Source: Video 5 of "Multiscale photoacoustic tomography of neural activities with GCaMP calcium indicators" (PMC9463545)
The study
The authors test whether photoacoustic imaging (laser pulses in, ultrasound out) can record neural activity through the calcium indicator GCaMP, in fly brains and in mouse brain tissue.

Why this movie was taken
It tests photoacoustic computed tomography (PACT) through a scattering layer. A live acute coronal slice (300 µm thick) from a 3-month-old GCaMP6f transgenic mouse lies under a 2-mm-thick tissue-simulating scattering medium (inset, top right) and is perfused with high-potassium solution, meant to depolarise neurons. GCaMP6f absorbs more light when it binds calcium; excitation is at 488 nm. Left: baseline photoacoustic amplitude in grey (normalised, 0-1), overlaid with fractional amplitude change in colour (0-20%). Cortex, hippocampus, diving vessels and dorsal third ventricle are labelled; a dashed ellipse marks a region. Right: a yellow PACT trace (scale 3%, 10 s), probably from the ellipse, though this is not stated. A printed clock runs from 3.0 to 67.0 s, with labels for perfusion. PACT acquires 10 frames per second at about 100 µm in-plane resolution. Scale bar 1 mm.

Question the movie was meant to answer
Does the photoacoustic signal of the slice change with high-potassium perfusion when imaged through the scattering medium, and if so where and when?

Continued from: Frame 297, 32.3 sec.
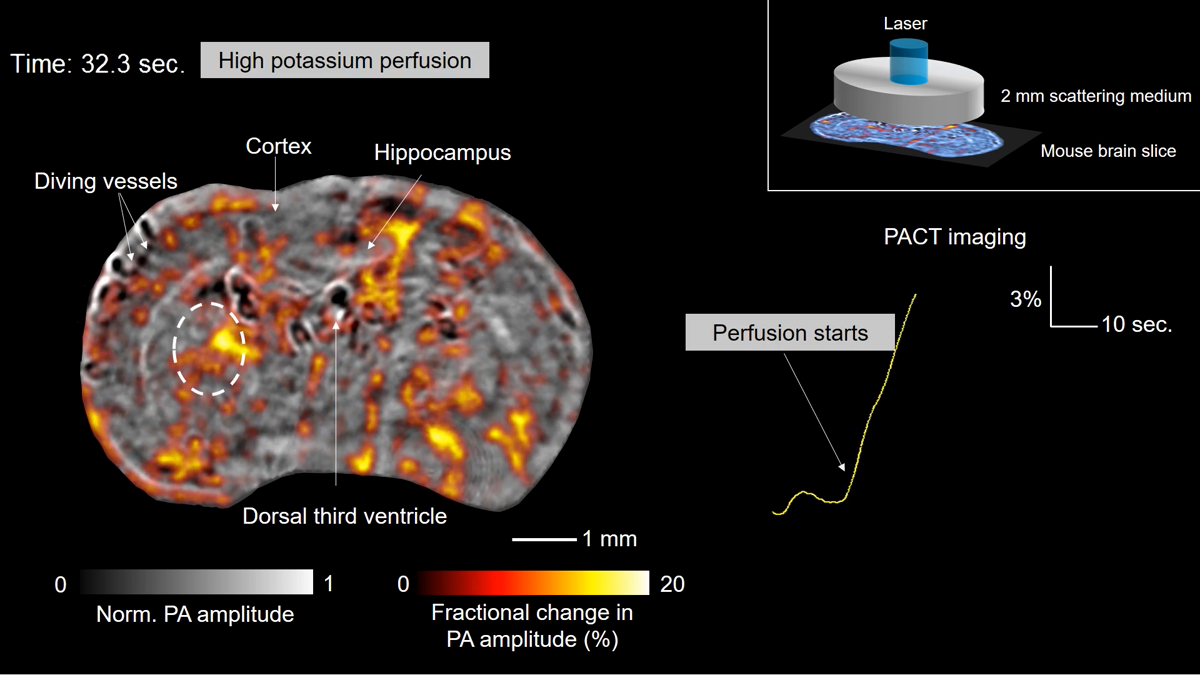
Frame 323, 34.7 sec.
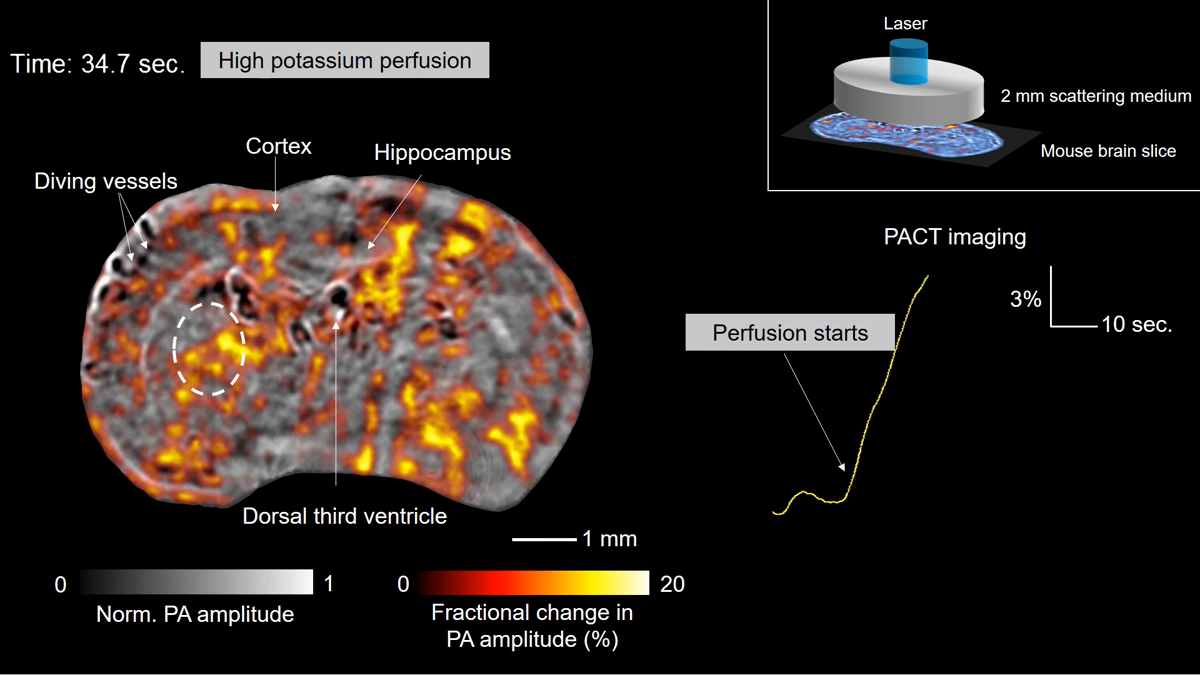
The slice's calcium load is probably still growing, but more slowly. The trace gains about 0.9% in 2.4 s, roughly half its earlier slope, reaching 10–11% above its level at perfusion onset. Potassium may be nearing equilibrium in the responding tissue, or channel inactivation and calcium pumping may be starting to offset entry.

In the ellipse, the medial core narrows and weakens slightly while the ventral half strengthens gradually, in separate patches of about 10–15%; its dorsal half dims. Signal also persists between the core and the ventricular border. This looks more like dispersed cell groups being recruited than a front leaving the core, though noise could rearrange the patches similarly.

Lateral cortex, the hippocampal band and ventral tissue in the opposite hemisphere also rebound, the cortex most strongly. The preceding shared dip was therefore probably a passing fluctuation rather than the start of channel inactivation. A laser or baseline drift could be common to the whole slice and still leave weakly active tissue, such as midline dorsal cortex, below the displayed range.

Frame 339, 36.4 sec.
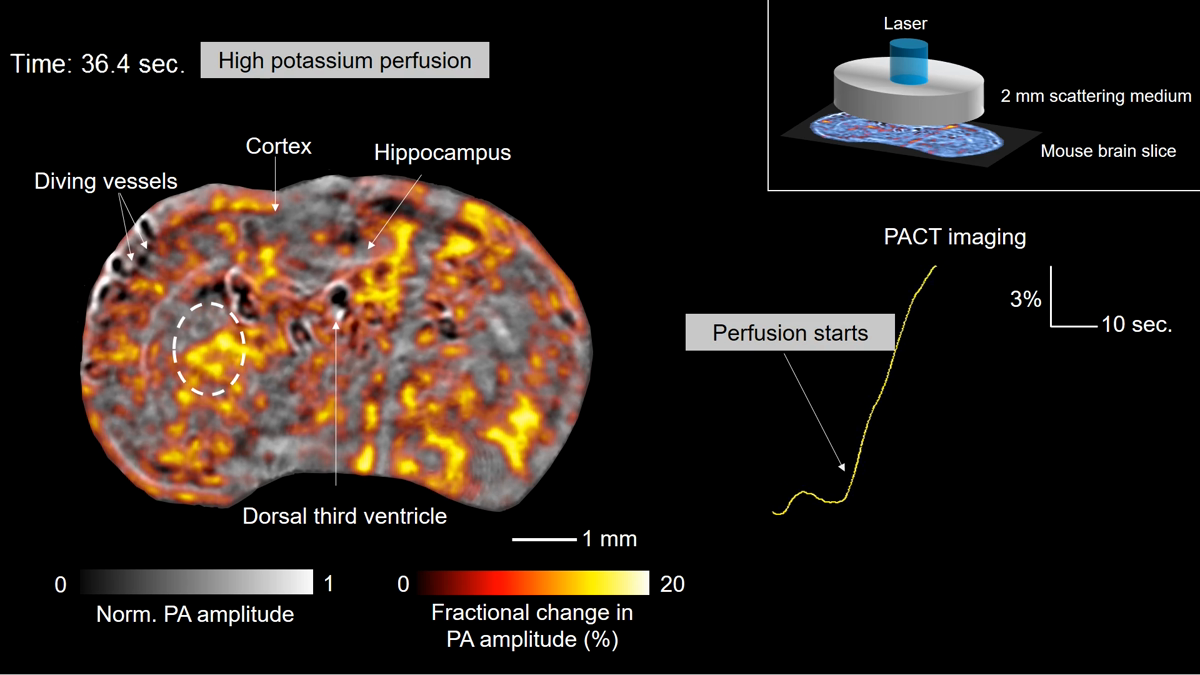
The ellipse's tissue is filling in as the overall rise slows, as expected if weakly responding cells are catching up while those that responded earlier near a balance between calcium entry and removal. Over 1.7 s, the separate ventral patches strengthen and join the medial core, forming a nearly continuous area about 0.9 mm wide at roughly 15–18%. It fills in at several places rather than advancing from the core, which suits dispersed recruitment. The dorsal half stays weak, perhaps from poorer cell health or lower GCaMP6f expression.

The trace adds only about 0.6%, a slightly lower slope than before, reaching 11–12% above its level at perfusion onset. Channel inactivation, calcium pumping or indicator saturation could contribute, but the trace cannot separate them.

Cortex and ventral tissue of both hemispheres also strengthen by 1 percentage point or more, and midline dorsal cortex shows its widest, though still faint, change so far. The ellipse's ventral half gains about 2 points, only modestly more than elsewhere. Much of the filling-in could therefore be a shared baseline rise lifting weak tissue into view, with a smaller local calcium gain on top.

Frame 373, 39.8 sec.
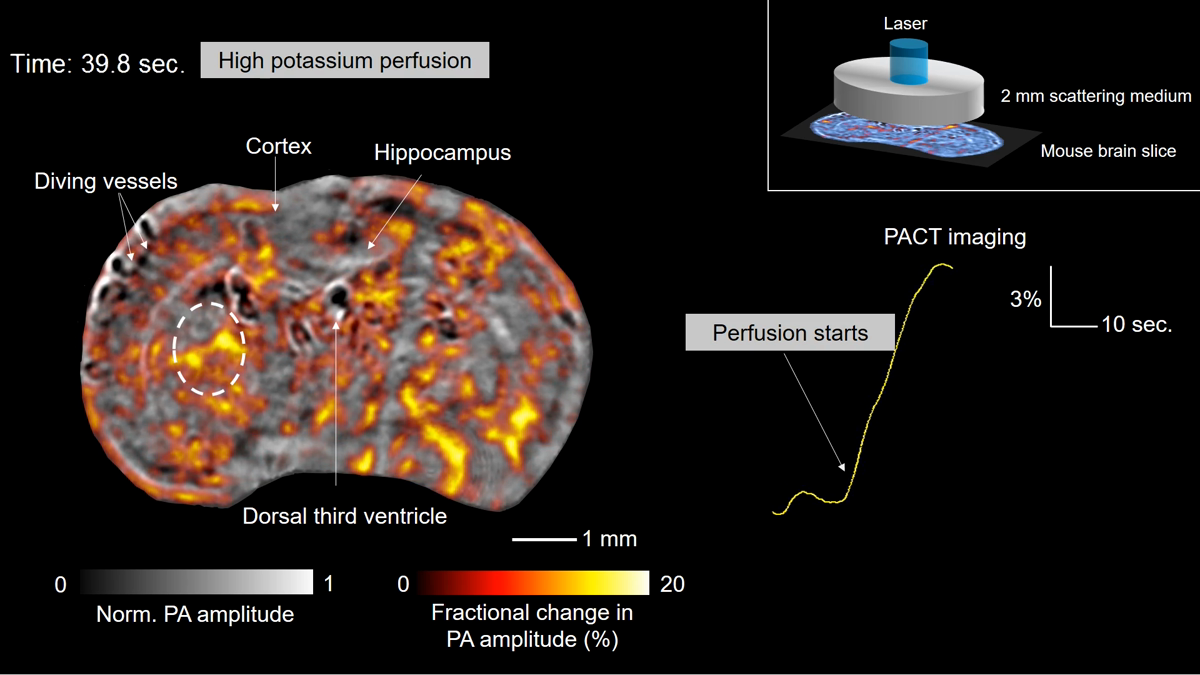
The slice's potassium response has stopped growing for the first time, suggesting that calcium removal now matches or slightly exceeds entry. The trace gains barely 0.1%, peaks near 38 s at almost 12% above its level at perfusion onset, then slips about 0.2%. That dip is smaller than the unstimulated wander, so the plateau is firmer than the decline.

The ellipse's active area holds, slightly fuller, until about 38.6 s, then shrinks, fastest in the last second. Its ventral half dims and breaks up, while the medial core stays near 18%. Cortex, the hippocampal band and ventral tissue of both hemispheres fade too, though the strongest ventral patches persist. Channel inactivation and calcium pumping during maintained depolarisation could produce this; indicator saturation could flatten the signal but not lower it. The loss is shared by distant sites, as in the dip near 32 s that reversed, so a passing baseline fluctuation remains possible. This time, however, the trace turns as well.

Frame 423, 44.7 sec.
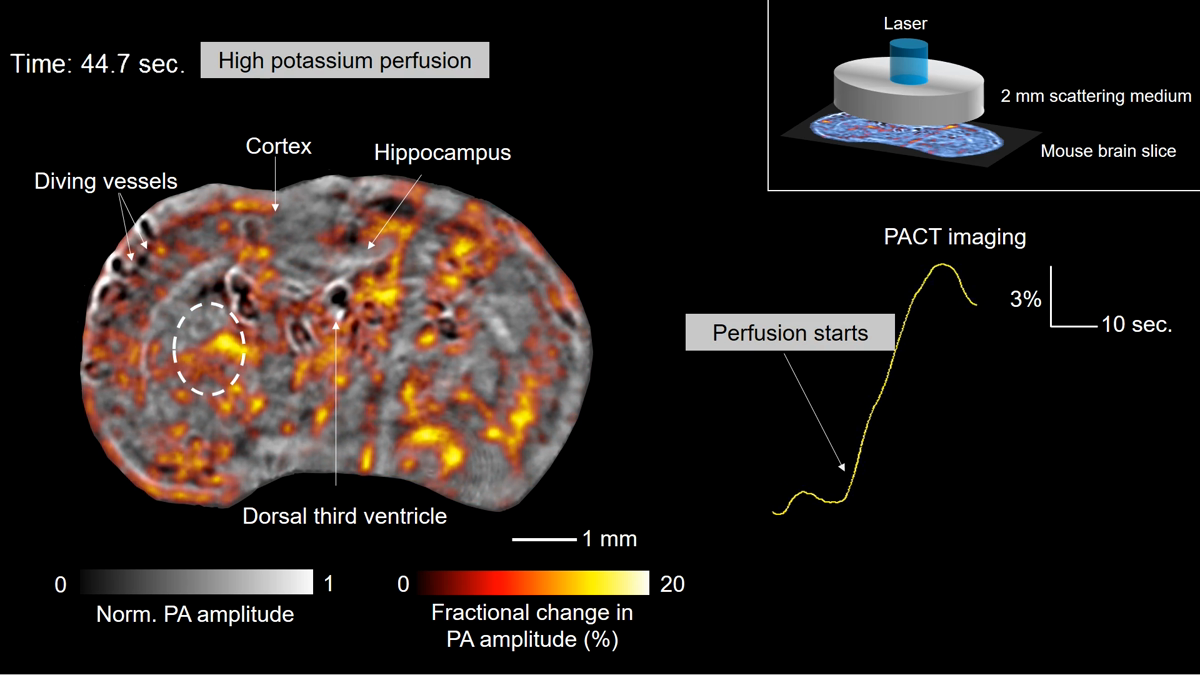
The slice's potassium response is now declining: calcium removal probably exceeds entry, although perfusion is still labelled. The trace falls about 2% in 4.9 s, roughly half as fast as it climbed, to between 9 and 10% above its level at perfusion onset. This exceeds the 1% unstimulated wander, so the decline is firmer than it looked at 39.8 s. GCaMP6f normally releases calcium within about a second, so the slower fall more likely follows calcium than indicator kinetics. In cultured neurons, high potassium keeps calcium raised for as long as it is applied [PMC7711227], so falling bath potassium deserves weight beside channel inactivation and calcium pumping; bleaching or cell swelling could add to it.

In the ellipse, the ventral and lateral patches weaken while the medial core persists near 18%, perhaps because its cells sustain calcium entry longer. Cortex, the hippocampal band and ventral tissue rebound together near 42–43 s, then fade by 44.7 s, most clearly in the opposite ventral tissue. The trace keeps falling through that rebound, so a brief shared baseline fluctuation probably overlies the slower decline.

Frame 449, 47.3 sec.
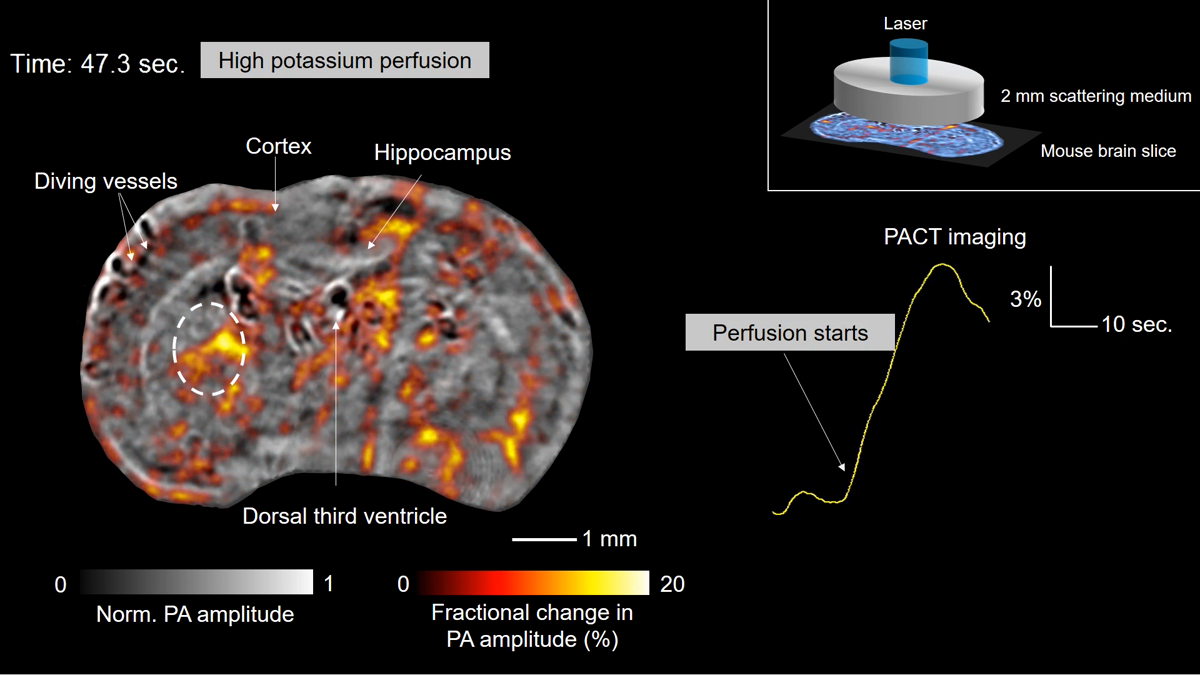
The slice's calcium load keeps falling on average, but its fading is uneven: most tissue loses signal while the ellipse's medial core holds out. The trace drops about 0.8% in 2.6 s, slightly slower than before, to about 9% above its level at perfusion onset. Calcium removal therefore probably still exceeds entry, well short of full recovery.

The ellipse's core and ventral patches strengthen until about 46 s, then the ventral part thins while the core stays near 20%, brighter than at 44.7 s. Cortex, the opposite hippocampal band and ventral tissue in both hemispheres fade, mostly in the last second, although a patch beside the ellipse-side hippocampus persists. The core's cells may keep calcium channels open longer or clear calcium more slowly; a noise-prone site remains possible, since this spot also rose before potassium.

The ellipse's brief gain against a falling trace again weakens it as the trace's source, unless smoothing delays the trace. The shared late fading resembles earlier dips that reversed.

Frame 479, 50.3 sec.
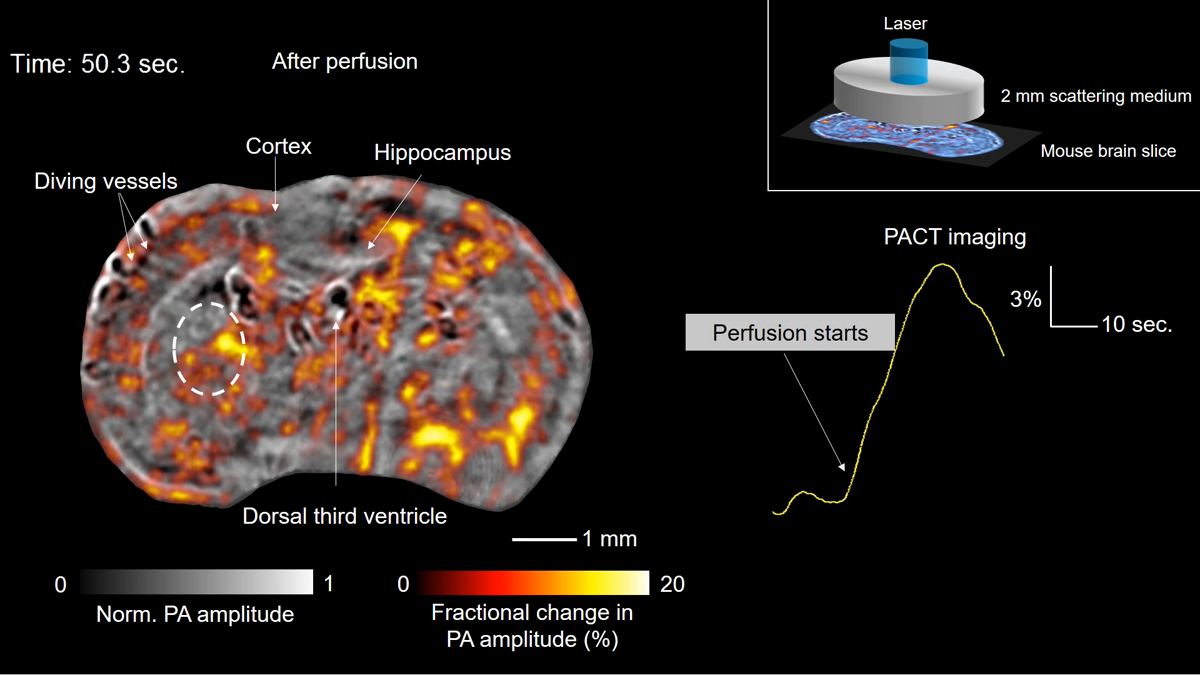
The ellipse's tissue is probably losing calcium faster now that high-potassium perfusion is labelled as over, from about 48 s. The trace falls about 1.7% in 3 s, nearly twice its recent rate, to about 7% above its level at perfusion onset. As external potassium falls, neurons should repolarise, closing calcium channels while pumps and exchangers keep clearing calcium. The steepening begins close to the label change, so potassium may have started falling slightly earlier; full washout should take longer.

In the ellipse, the ventral and lateral patches thin and break up, and the medial core narrows while staying near 18–20%. This matches the trace, partly restoring the ellipse as its source.

The rest of the slice does not follow: cortex, the opposite hippocampal band and especially opposite ventral tissue strengthen. The late fading at 47.3 s was therefore another passing dip. Slower local washout could sustain calcium there, but renewed gain at distant sites after potassium stops more likely includes baseline fluctuation.

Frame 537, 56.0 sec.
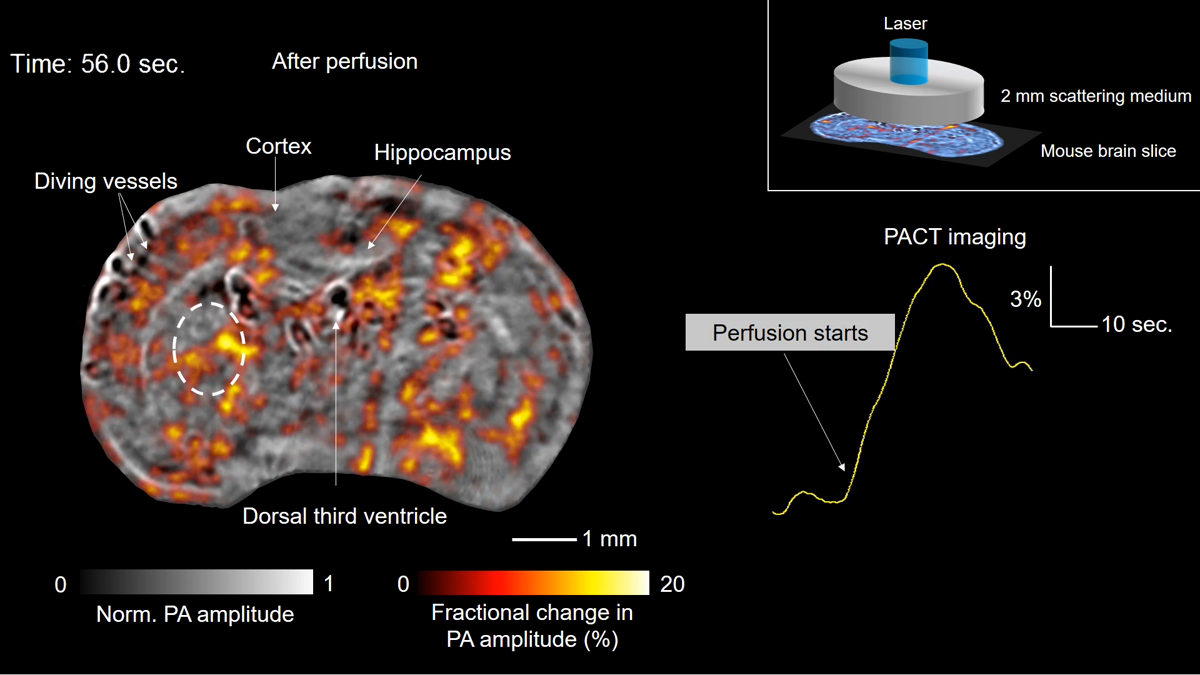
The slice's return toward baseline has stalled, leaving what is probably a residual calcium load. The trace falls until about 52–53 s, recovers slightly, then dips again, ending near 6.5% above its level at perfusion onset. That wobble is within the 1% unstimulated wander, so the stall is firmer than either turn. Potassium leaving the slice's interior slowly could keep some neurons partly depolarised, so that entry again nearly matches removal, though baseline drift could hold the trace up too. The steep fall reported at 50.3 s was brief, so it is weaker evidence of washout than I suggested.

In the ellipse, the ventral patches thin until about 53 s, then largely rebuild by 56 s while the medial core stays near 17–18%, roughly matching the stall. Cortex on the ellipse's side does the same, dipping near 53 s and returning to its 50.3 s strength, so the ellipse's rebuilding may be partly a shared fluctuation. The opposite ventral tissue and hippocampal–cortical band fade without such a return, as expected if their earlier rebound was passing or their potassium is clearing later. Recovery is therefore not uniform.

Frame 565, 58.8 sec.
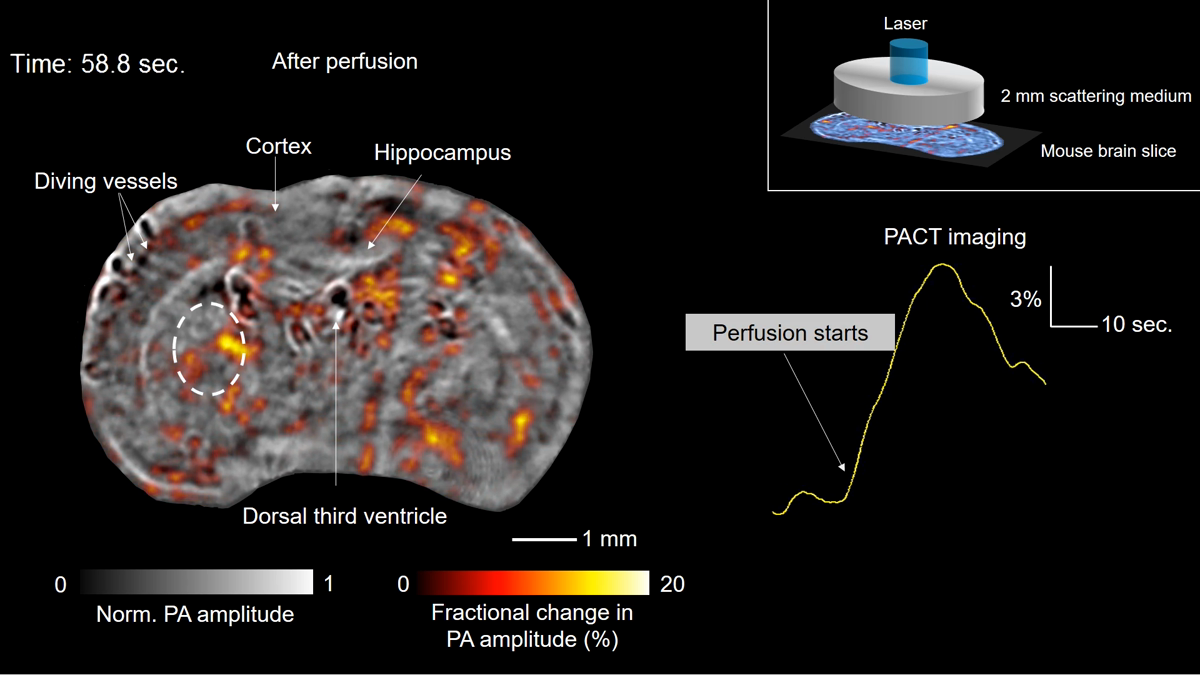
The slice's recovery may have resumed after the stall: most tissue and the trace now fall together. The trace slips about 0.7% in 2.8 s, a third of the speed of its climb, to nearly 6% above its level at perfusion onset. So slow a decline would fit potassium diffusing out of the slice, with neurons repolarising gradually and pumps clearing the calcium that remains. However, the step is within the 1% unstimulated wander.

Fractional change fades in ellipse-side cortex and ventral tissue, then more sharply in opposite ventral tissue over the last second. In the ellipse, the ventral patches thin, and the medial core shrinks and weakens to about 16%. The ellipse-side cortical recovery seen at 56.0 s was therefore transient. Across the slice the loss is about 2 percentage points at moderate and strong sites alike. Calcium clearance should take more from the most loaded tissue, so an equal loss looks more like a shared fall in baseline or laser energy, as in earlier fades that reversed. Signal beside the dorsal third ventricle and in the opposite hippocampal–cortical band weakens but persists, so any recovery is incomplete.

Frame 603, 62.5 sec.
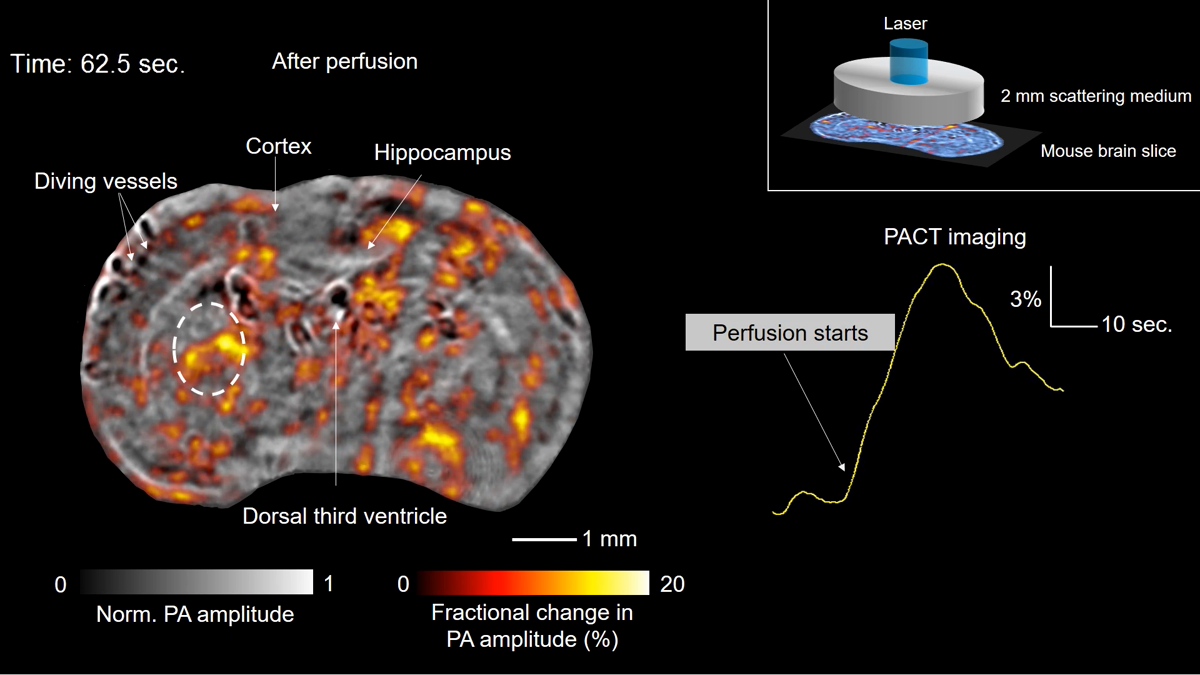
The slice's recovery has nearly stalled again, and signal returns across the map without any new stimulus. Fractional change stays low until about 60 s, then strengthens in place, fastest after 61 s, in ellipse-side and opposite cortex, the opposite hippocampus and ventral tissue of both hemispheres. In the ellipse, the medial core and the ventrolateral patch grow toward each other and join into a band of about 15–18%, while the dorsal part stays quiet.

Neurons could fire again as falling potassium lets inactivated sodium channels recover, readmitting calcium. However, moderate and strong sites in both hemispheres gain similar amounts, about the 2 percentage points lost in the preceding fade, which fits a shared baseline or laser fluctuation better than local firing. The trace loses only about 0.4% in 3.7 s and flattens near 5.3% above its level at perfusion onset, perhaps because residual potassium still sustains some calcium entry.

The shared fade at 58.8 s was therefore mostly another passing dip, which removes the main support for resumed recovery.

